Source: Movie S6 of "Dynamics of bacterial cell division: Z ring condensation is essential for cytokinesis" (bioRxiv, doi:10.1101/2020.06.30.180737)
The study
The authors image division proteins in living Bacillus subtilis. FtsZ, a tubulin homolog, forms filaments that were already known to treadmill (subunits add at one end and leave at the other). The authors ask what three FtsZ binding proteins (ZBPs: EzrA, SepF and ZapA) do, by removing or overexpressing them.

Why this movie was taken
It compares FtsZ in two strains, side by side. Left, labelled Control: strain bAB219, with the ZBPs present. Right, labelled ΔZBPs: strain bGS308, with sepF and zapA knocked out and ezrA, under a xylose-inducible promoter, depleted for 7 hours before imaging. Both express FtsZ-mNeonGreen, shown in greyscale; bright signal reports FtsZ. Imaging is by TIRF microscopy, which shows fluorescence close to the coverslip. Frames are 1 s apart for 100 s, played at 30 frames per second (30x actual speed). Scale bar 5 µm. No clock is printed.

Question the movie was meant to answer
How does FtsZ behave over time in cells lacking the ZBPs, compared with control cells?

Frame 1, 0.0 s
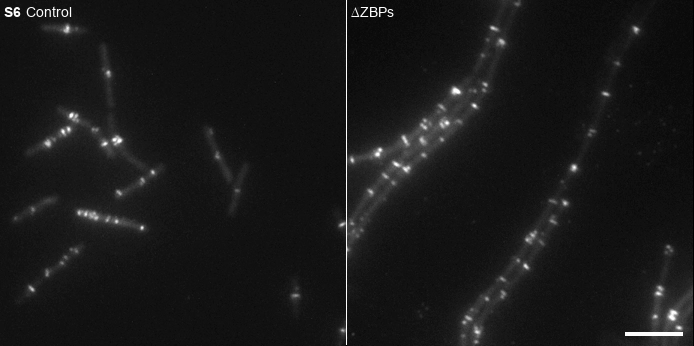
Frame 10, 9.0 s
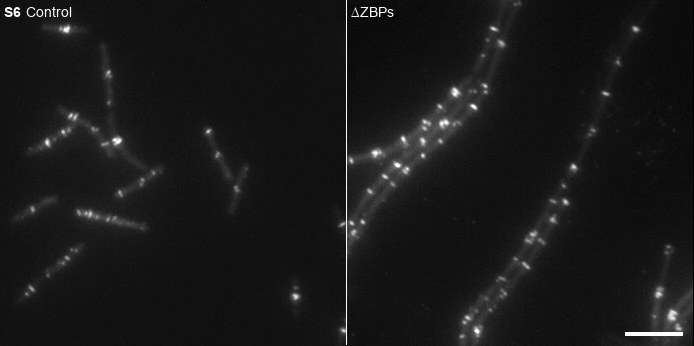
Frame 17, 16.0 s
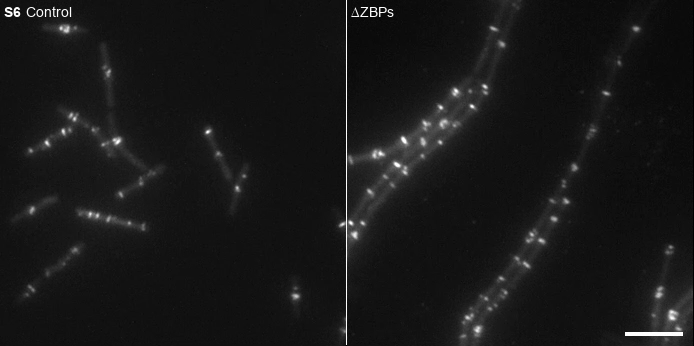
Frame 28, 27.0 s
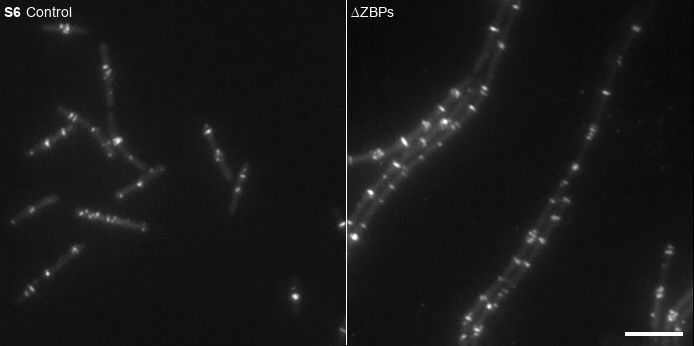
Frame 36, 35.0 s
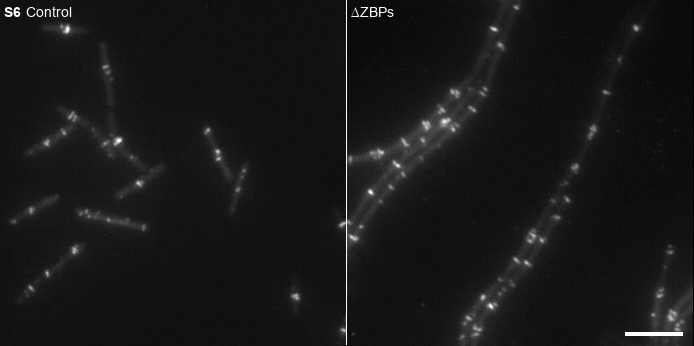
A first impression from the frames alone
An FtsZ site empties for over half a minute, then refills at the same place on the moving cell. Seen: a focus present at 0 to 25 s fades by about 33 to 36 s. Little or nothing stands out from the haze there in the sampled frames from about 42 to 73 s. A weak focus returns by 76 to 82 s and is bright at 90 to 96 s. Meanwhile its strand slid past its neighbour, and the sites on either side moved roughly 0.6 to 0.7 µm. The returning focus lies about where the old one should have been carried, to within about 0.15 µm by eye. Inference: what persists is a permitted zone attached to the cell body, not the filaments themselves. The mark could be a gap between nucleoids, a Min minimum, leftover FtsA or other membrane anchor, or a local wall or curvature feature. A fixed bright spot on the glass is unlikely because the site moved with the cell. This is stronger evidence for site memory than persistence of a continuously occupied site, and it would mean the memory does not need ZBPs. It is one clear case, measured by eye.

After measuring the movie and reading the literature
FtsZ spot leaves view, then another returns there
In one bacterial filament lacking three division helper proteins, a spot of FtsZ left over one edge of the lit side of the cell and about 41 seconds later a spot came in over the same edge about 0.1 µm from the old place along the cell, which fits FtsZ moving in and out of the lit side and does not show that the site ever emptied, because the far side was not imaged.

The event is real, but what it means for the whole site cannot be settled here: TIRF lights one side of the cell and the rest of the ring was not imaged.

In one strand of the ΔZBP bundle a focus is bright until about 20 s, gone by about 35 s, and returns from about 76 s. Flanking foci slid 0.63 and 0.70 µm; after correction the new focus lies 84 to 111 nm from the old one. The gap is as dark as the strand's other haze. The reader's times, sliding and distance hold.

The stills could not show how it left. The old focus drifts outward and is lost at the outer edge; the new one appears at that edge and moves inward, each at about 10 nm/s. Both edges of the spot shift, so it is displaced and not only shrinking. Neighbouring foci move differently, so the cell did not roll. My reading for this event is FtsZ moving out of, and other FtsZ moving into, the lit arc. A simulated ring that never empties gives gaps of 41 s or more in 15 to 57% of cases with two or three filaments, though filament number is assumed and turnover omitted.

Three results go against it. The speed is well below the paper's usual 28 nm/s. Of four isolated ΔZBP returns, only this one shows same-edge exit and entry; one site fades in place. With four to six filaments such a gap is uncommon. True disassembly and re-formation stays possible, at about 0.2.

Does position persist? In the five ΔZBP strands, 4 of 9 isolated new foci lay within 0.26 µm of an old position, against 0.7 to 1.2 expected; 5 of 9 did not, and one of the four is not clean. Control movie S1 shows no excess (3 of 15 against 2.1 to 2.5), nor clearly do the S6 control cells (9 of 16 against about 6.8). So site persistence is modestly supported in one field of one strain and is not shown elsewhere.

The paper already reports regularly spaced ΔZBP bands with normal treadmilling and localization, and assumes they do not disassemble. Whitley and colleagues describe sparse mobile and immobile filaments in nascent rings and warn that TIRF shows only part of them. What is left is one timed example. The cause of the axial position is untested. Imaging the full circumference, as in vertically held cells, with a DNA marker would decide.

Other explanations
(1) The band really disassembled and FtsZ re-formed at a body-fixed site (the reader's reading). For: clean lit face for 41 s; the spot narrows as it goes and widens as it returns; another site (inner 188) fades in place. Against: both edges of the index spot shift outward and later inward, at one side. Probability 0.2.
(2) The same filament circled the cell: it should enter by the opposite edge (0% same-edge with one filament). A hidden reversal is not excluded. 0.03.
(3) Cell roll or tilt: foci on the strand disagree in direction, but haze shifted 0.5 px outward. 0.03.
(4) Focus, bleaching, speck on the glass or video artefact: flanking foci stay visible, the site moved with the cell. 0.02.
(5) Coincidence of position, or other: 0.02 as a full account. For this event alone the chance of landing inside the same 0.26 µm window is 0.14 (uniform) or 0.30 (within 1 µm), so one case is weak.
What sets the axial position (nucleoid gap, Min, FtsA, wall) is untested: no such channel.

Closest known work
Nearest: PMC8079713 (opened). Same: B. subtilis nascent rings are sparse filaments around the circumference, 35% immobile, median 19 nm/s, and TIRF gives only partial snapshots of them. Differs: ZBPs present, cells held vertically. Left as new here: one timed, sliding-corrected clearing and refilling of the lit face in a ΔZBP band.
PMC7858058 (opened in passages): FtsZ recondenses at the same interchromosome position with or without Noc, on the cell-cycle scale.
PMC3310732 (opened in passages): division-site identity without Min or Noc and a proposed mark; no filament dynamics.
Not available: the published version of this preprint did not appear in the search; PMC5485650 is not in the open collection.

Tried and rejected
Rejected: weak residual focus; one filament making a circuit; cell roll; video or bleaching artefact.
Withdrawn from my first version: that S1 repeats it (no excess over chance); the pooled 5 of 10, because one event lay where sliding correction failed (beyond 240 px on the outer strand), now 4 of 9; and edge exit as the rule for returns (1 of 4).
Not relied on: loose pooled counts (9 of 21 against 1.9 uniform or 4.0 local; 16 of 30 against 3.6), which births beside wide bands inflate. The longA return counts in the 4 of 9 but is not clean in its gap; without it 3 of 9 remain, not retested. Criteria were chosen after seeing the movie, and strands may be parts of the same chains, so p values are indicative.

